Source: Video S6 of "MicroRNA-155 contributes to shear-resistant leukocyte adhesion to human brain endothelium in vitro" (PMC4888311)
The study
The authors flow human leukocyte lines over a monolayer of human brain endothelial cells (hCMEC/D3, a blood-brain barrier model) and test whether endothelial microRNA-155 plays a part in firm leukocyte adhesion under shear.

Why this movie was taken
It is a control. The endothelial cells were transfected with a scrambled anti-miR, the control for the microRNA-155 inhibitor, and received no cytokines. Jurkat cells (a T cell line) labelled with the green dye CMFDA are seen in the FITC channel; the endothelium is unlabelled and not visible here. Single panel, 10x objective, field of view 640 x 480 µm. Flow is 0.5 dyn/cm2 for 5 min, then 1.5 dyn/cm2 for 30 s; stated recording time 5.5 min, 40 images per min (phase-contrast and FITC). No clock is printed. Small green arrowheads are drawn on the frames; they are annotations, not cells, and this caption does not explain them.

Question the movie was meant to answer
How do Jurkat cells behave on control, unstimulated brain endothelium under low flow and after flow is raised, and how many, if any, adhere firmly?

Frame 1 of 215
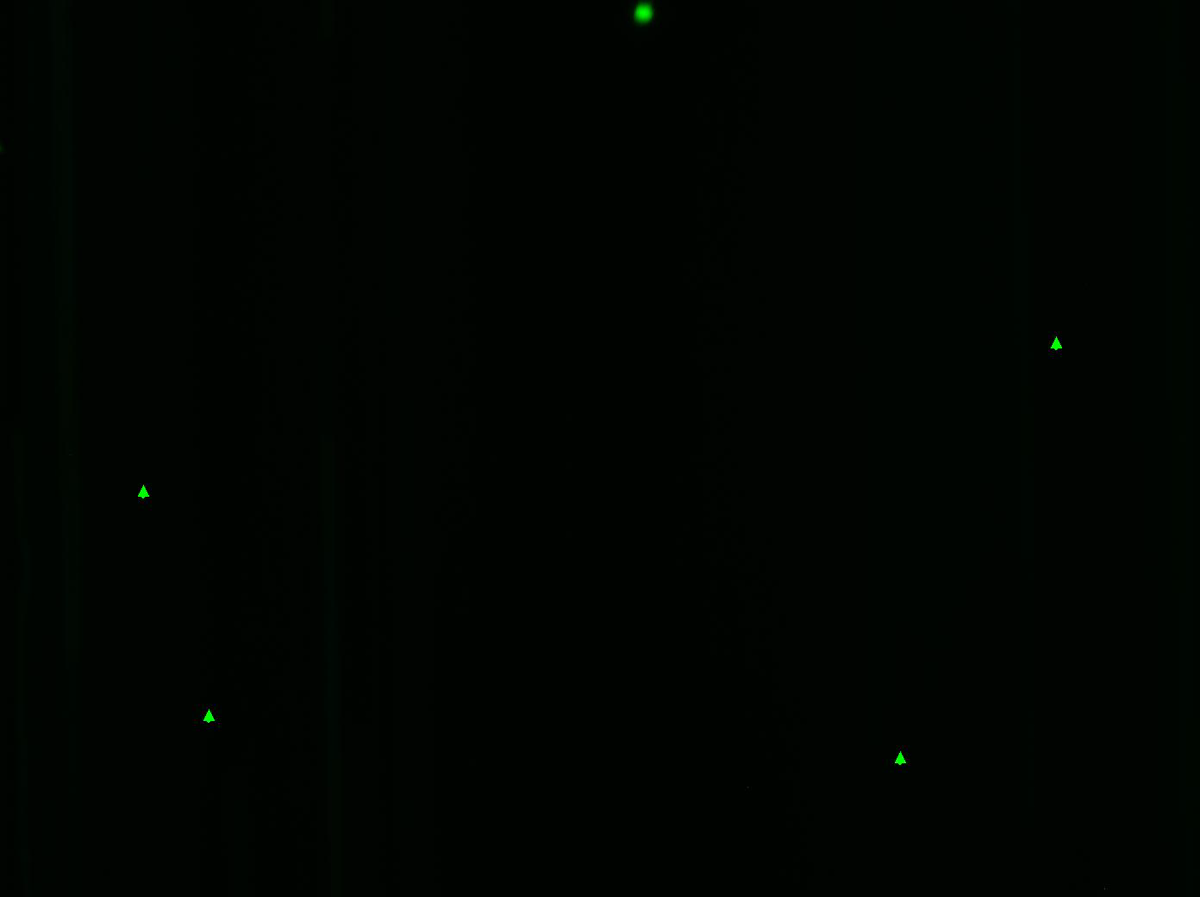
This is a stripped-down model of leukocyte capture at the blood-brain barrier: Jurkat T cells carried in flow over a monolayer of human brain endothelial cells, which is present but unlabelled. In vessels, a leukocyte is first slowed by short-lived bonds, through selectins or α4 integrin binding VCAM-1. It arrests firmly only if integrins such as VLA-4 and LFA-1 hold on to enough VCAM-1 and ICAM-1 to resist drag. Cytokines raise these endothelial ligands; this monolayer received none, and the scrambled anti-miR should leave microRNA-155 at its low resting level. The test is whether any T cell binds at 0.5 dyn/cm2 and then withstands a threefold rise in drag.

At the start, the endothelium holds almost no T cells. One CMFDA-loaded cell, about 10 µm across as expected for a Jurkat cell, is compact and round at the upstream or downstream edge of the field, so it moved little during the exposure; a single frame cannot separate firm arrest from a brief tether or slow rolling. Faint parallel streaks are probably T cells swept past without binding, smeared along the flow axis. The four arrowheads point to no visible cell yet, and may mark sites where cells appear later.

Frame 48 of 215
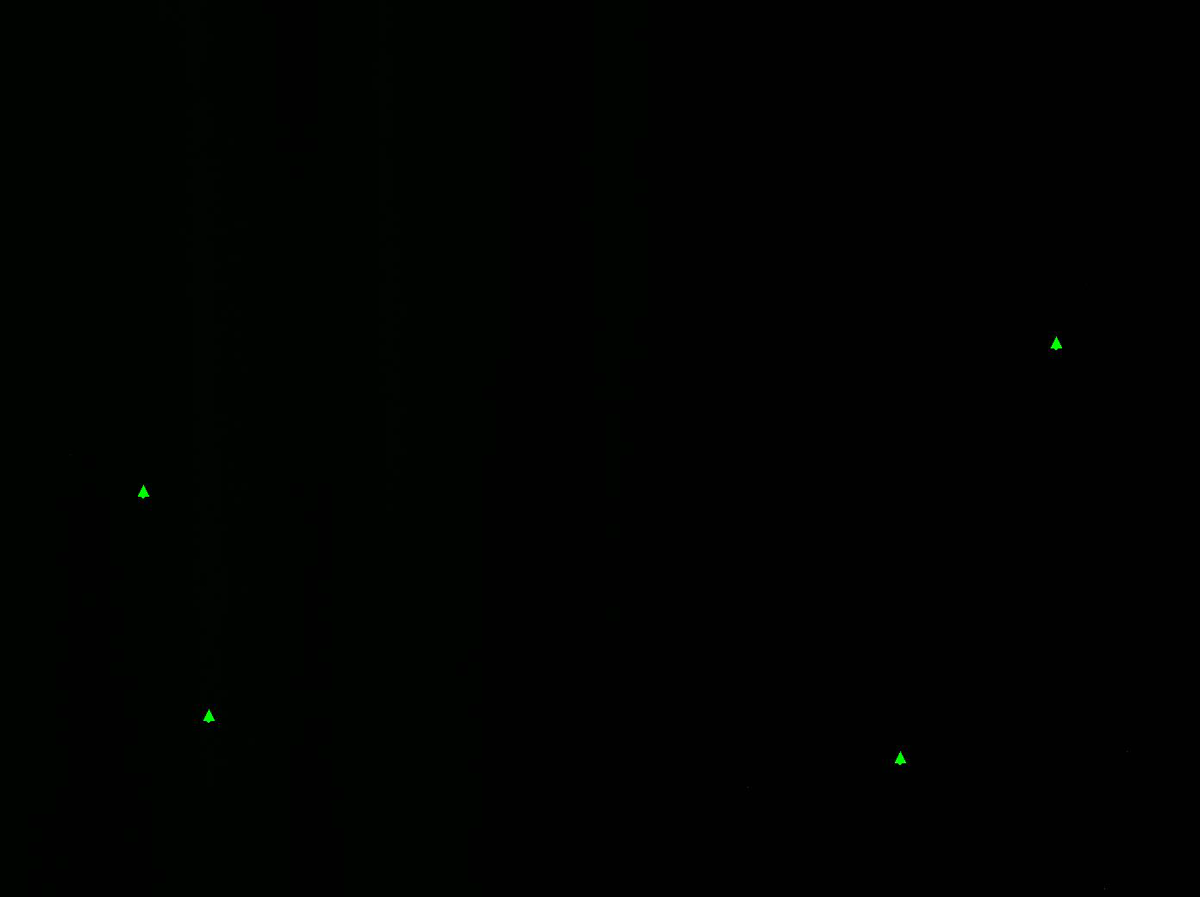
For about the first 70 s the resting brain endothelium is not being tested, because hardly any T cells have reached it. The Jurkat cell seen at the start is gone in the next image, 1.5 s later, and the faint streaks and haze vanish with it. All then stay absent until about 69 s. One cell letting go would not clear the haze as well, so either the fluid over the field was exchanged abruptly or the opening image was not taken in the same unbroken run. It says nothing reliable about detachment.

By about 70 s, still at 0.5 dyn/cm2 by the stated protocol, the first wide, dim streaks cross along the flow axis as the background glow of CMFDA-loaded cells begins to rise. This is probably the front of the labelled suspension, carried in mid-stream above the monolayer. No cell is bound, including at the arrowheads, but an empty surface before delivery cannot be read as a lack of VCAM-1, ICAM-1 or chemokine.

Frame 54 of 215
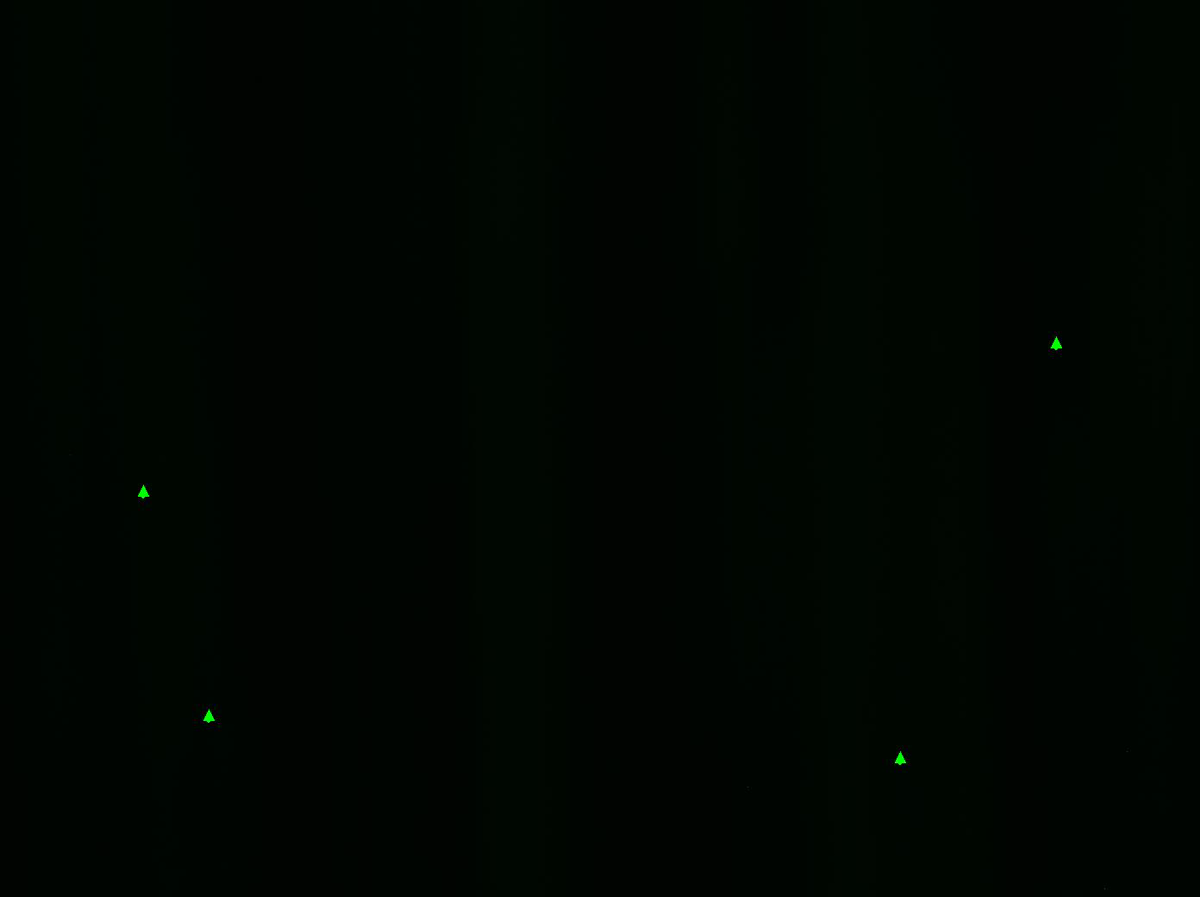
The labelled T cell suspension is now arriving over the resting endothelium, but probably well above it. Over these 9 s the background glow roughly triples and the streaks along the flow axis grow more numerous, in different lanes from frame to frame. They are diffuse and typically about 50 µm across, several cell diameters, with none as narrow as one Jurkat cell. These cells are therefore probably out of focus, carried in mid-stream where their integrins cannot reach endothelial ligands. In flow between two walls the centre moves fastest, so mid-stream cells should lead and near-wall cells should follow later.

No compact, slow cell has appeared, including at the arrowheads, and firm adhesion remains zero at about 80 s. Because hardly any cell is yet seen near the surface, this zero probably reflects too little wall contact and says little about ligand or chemokine levels.

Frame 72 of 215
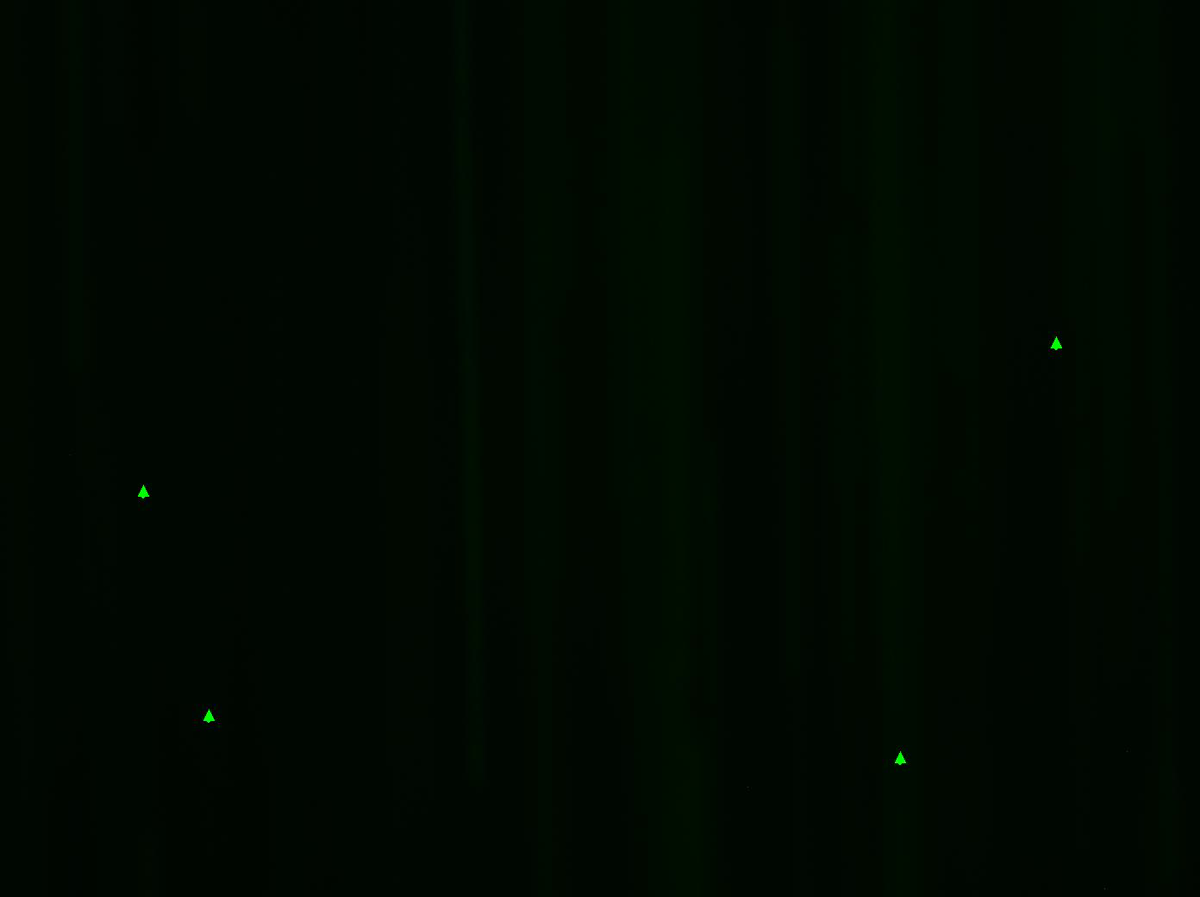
T cells are only now beginning to pass close to the resting endothelium, and none is slowed enough to arrest. For the first part of these 27 s the streaks stay broad and out of focus. From about 95 s, isolated tracks about one Jurkat cell wide appear in different lanes, and by about 108 s many lanes are filled at once, some narrow and others broad. The narrow ones are probably cells nearer the monolayer, as expected when slower near-wall cells arrive behind the mid-stream front, although a 10x objective keeps a thick layer in focus.

Several streaks end inside the field after roughly 200 to 400 µm. Drawn within one 1.5 s frame interval, they imply speeds of at least 130 to 280 µm/s. Rolling leukocytes usually move at up to tens of µm/s, so these cells are essentially carried by the flow, with no sign of sustained selectin or α4 integrin bonds. Firm adhesion remains zero, but cells have skimmed the surface for only about 15 s, too briefly to separate sparse ligand from few encounters.

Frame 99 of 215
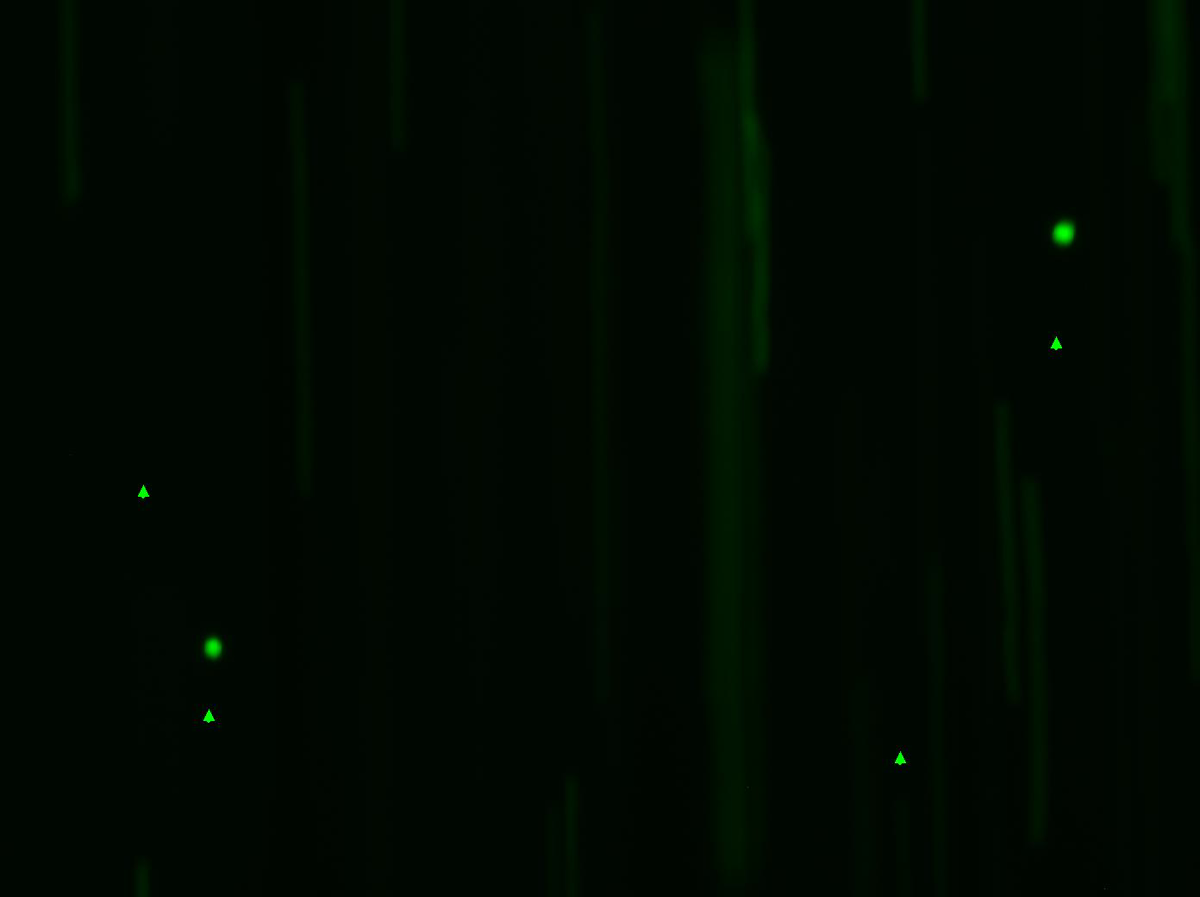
T cells are now being captured on the resting endothelium, so the surface is not completely non-adhesive. At about 138 s a Jurkat cell appears as a compact body. It first creeps at under 1 µm/s for 6 s, then advances in two hops of about 9 and 14 µm, each within 1.5 s, and is still beside the flow path at the end of the interval. Creep broken by hops fits stop-and-go tethering better than steady rolling: a few bonds hold, fail together, and form again a little downstream. A second cell arrives at about 142 s, slides about 14 µm in 1.5 s and then stays within 1 µm for 3 s.

The captures follow a rise in traffic near the monolayer: most tracks are now about one cell wide, bright and short (often about 140 to 200 µm), and a few kink around a bright spot, suggesting a momentary pause. Which bonds act is not shown. VLA-4 on sparse VCAM-1 is possible. In other human brain endothelium without cytokines, surface VCAM-1 was very low and blocking T cell β2 integrins reduced arrest (PMC10204262), so LFA-1 may contribute. Firm adhesion remains undemonstrated.

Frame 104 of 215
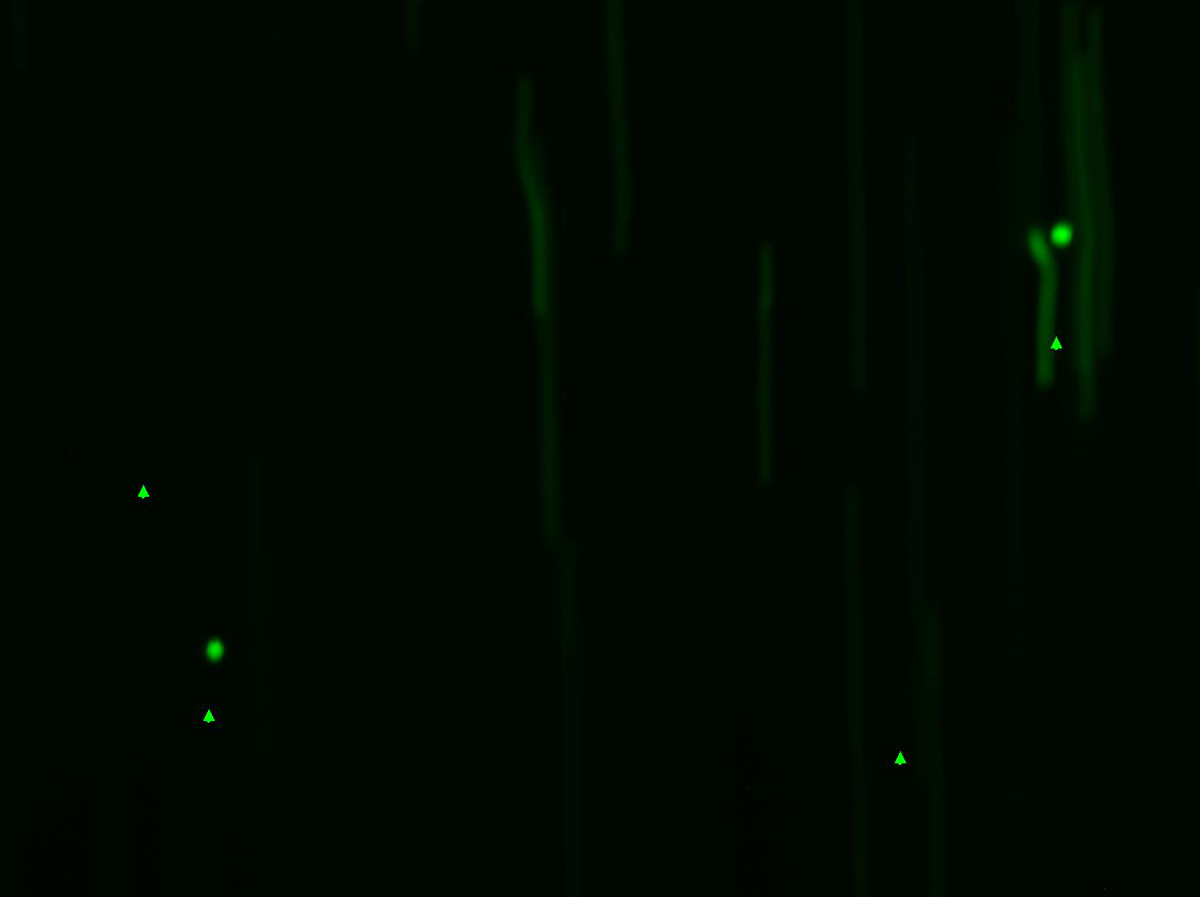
Two T cells now hold still on the resting endothelium, so at least provisional arrest is possible without cytokines. Over 7.5 s, each shifts by no more than about 2 µm, well below the roughly 4 µm/s seen earlier, so the slow movement noted before was probably a prelude to stopping. VLA-4 and LFA-1 may be holding on to sparse basal VCAM-1 and ICAM-1, but the bonds have been tested only briefly, at the nominal 0.5 dyn/cm2.

Most other T cells still sweep past. One arrives beside an arrested cell, pauses for up to about 1.5 s, then leaves along a bent path around its neighbour. The order shows which way flow runs and suggests a short-lived tether, to the endothelium or to the bound cell, although simple collision could also slow and deflect it. Two compact bodies at the field edge appear in only one frame, also too brief for arrest. The two stationary cells still await the shear increase.

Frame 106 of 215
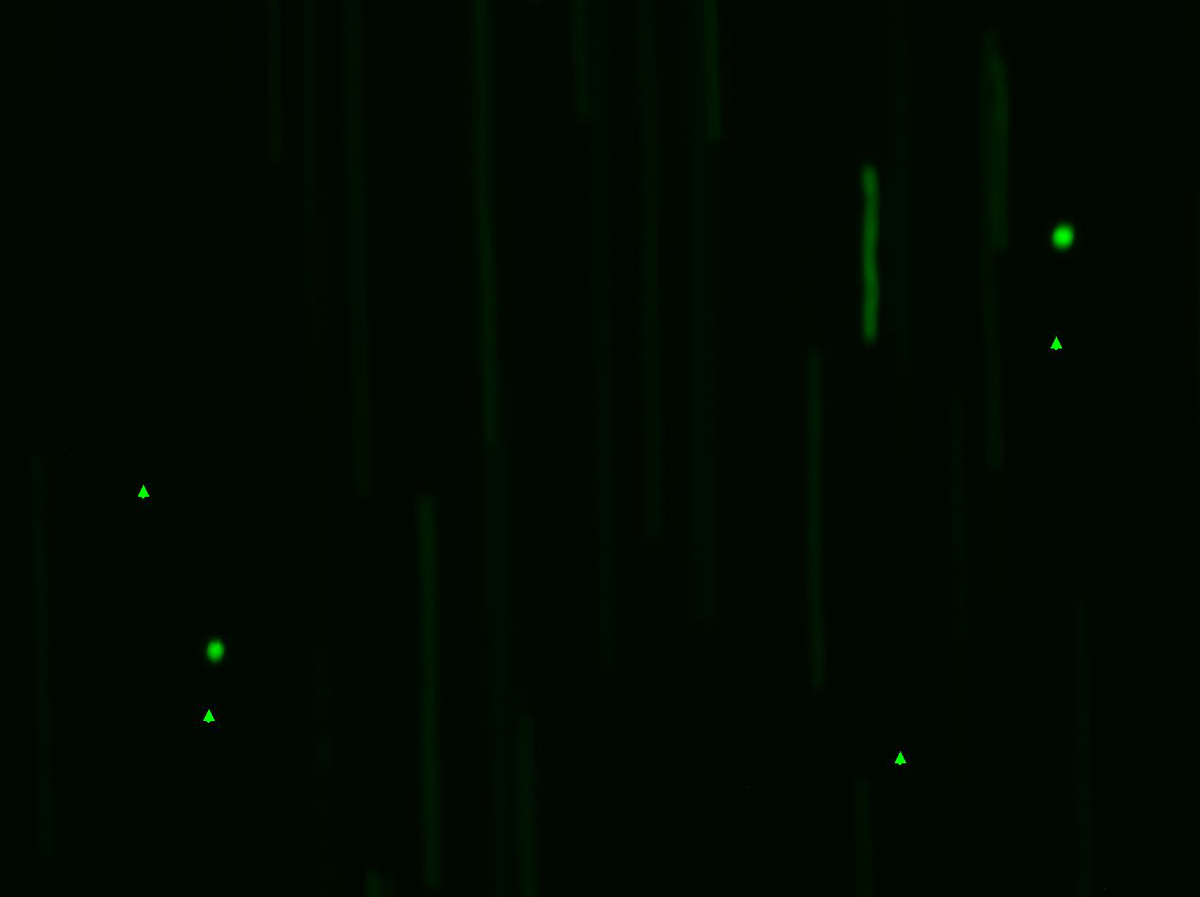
The two captured T cells keep their grip on the resting endothelium while the rest of the stream goes by. Neither shifts by more than about 1 µm in these 3 s, so both have now held for roughly 10 s, which makes arrest more convincing than a passing tether. They stay compact and round, with no visible spreading; probably a few VLA-4 or LFA-1 bonds on basal ligand suffice at this low drag.

The cell that brushed past its arrested neighbour is no longer beside it 1.5 s later. A short streak further downstream in nearly the same lane may be that cell, which supports a brief tether or collision rather than secondary capture.

Another T cell leaves a bright, narrow, slightly wavy track about 95 µm long, implying at least 60 µm/s. It is probably skimming the uneven monolayer, perhaps with fleeting contacts, but it is too fast for typical rolling. No new cell is captured: wall contact alone rarely produces arrest here.

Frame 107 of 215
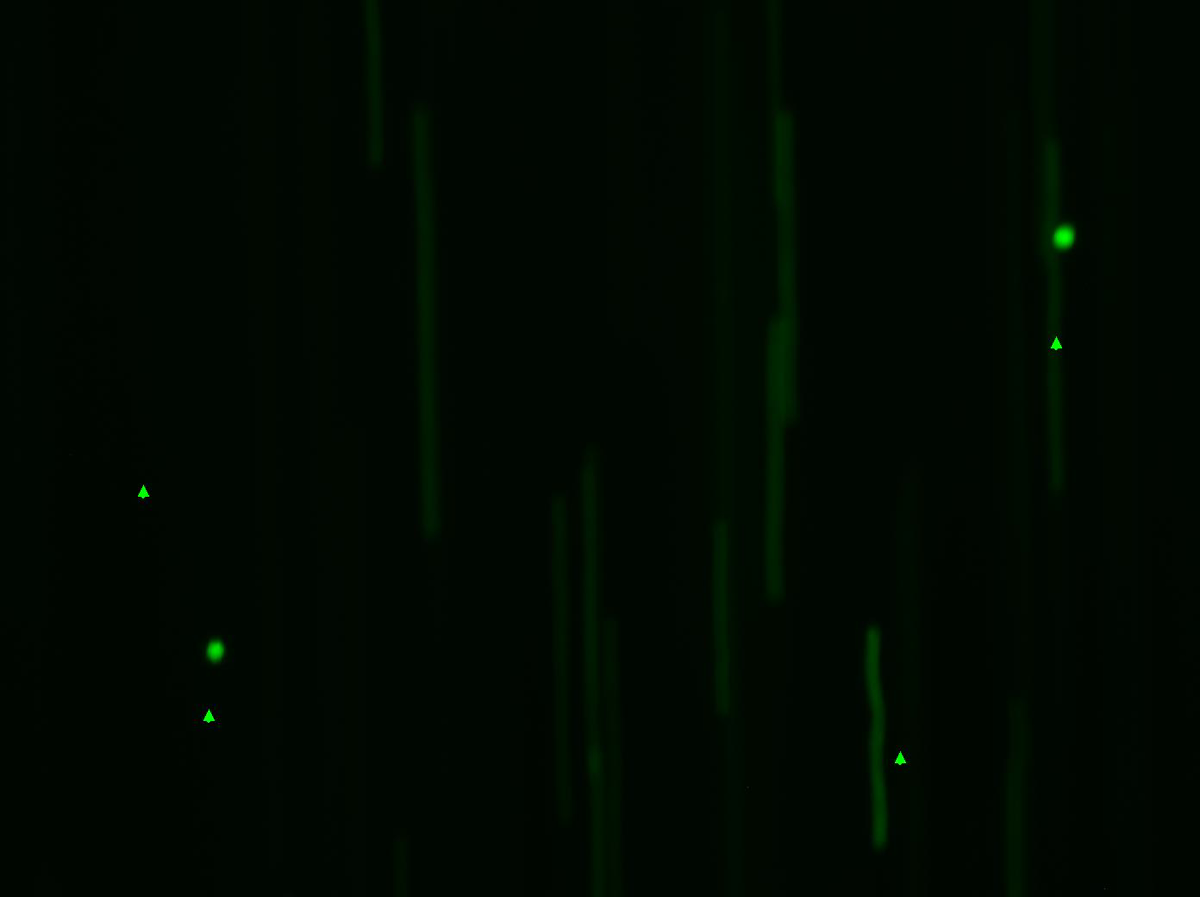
The two bound T cells hold through another 1.5 s, each shifting by less than about 1 µm, while a third shows how close contact can fail to become capture. The bright, wavy track reappears in the same lane about 245 µm downstream, almost certainly the same Jurkat cell, giving roughly 160 µm/s. Its tracks, 95 then about 120 µm long, therefore cover only part of each frame interval, so earlier streak speeds, including 60 µm/s, were underestimates, as their "at least" allowed.

At 0.5 dyn/cm2, 160 µm/s is about what hydrodynamics predicts for an unbound cell grazing the wall. The longer, dimmer second track suggests it sped up, perhaps lifting slightly or losing fleeting contacts. Basal ligands are probably too sparse, or its integrins too inactive, to brake it.

Another T cell passes an arrested one on a straight track offset by less than a cell diameter, so it probably travels above it, without dislodging it. No new cell is captured.

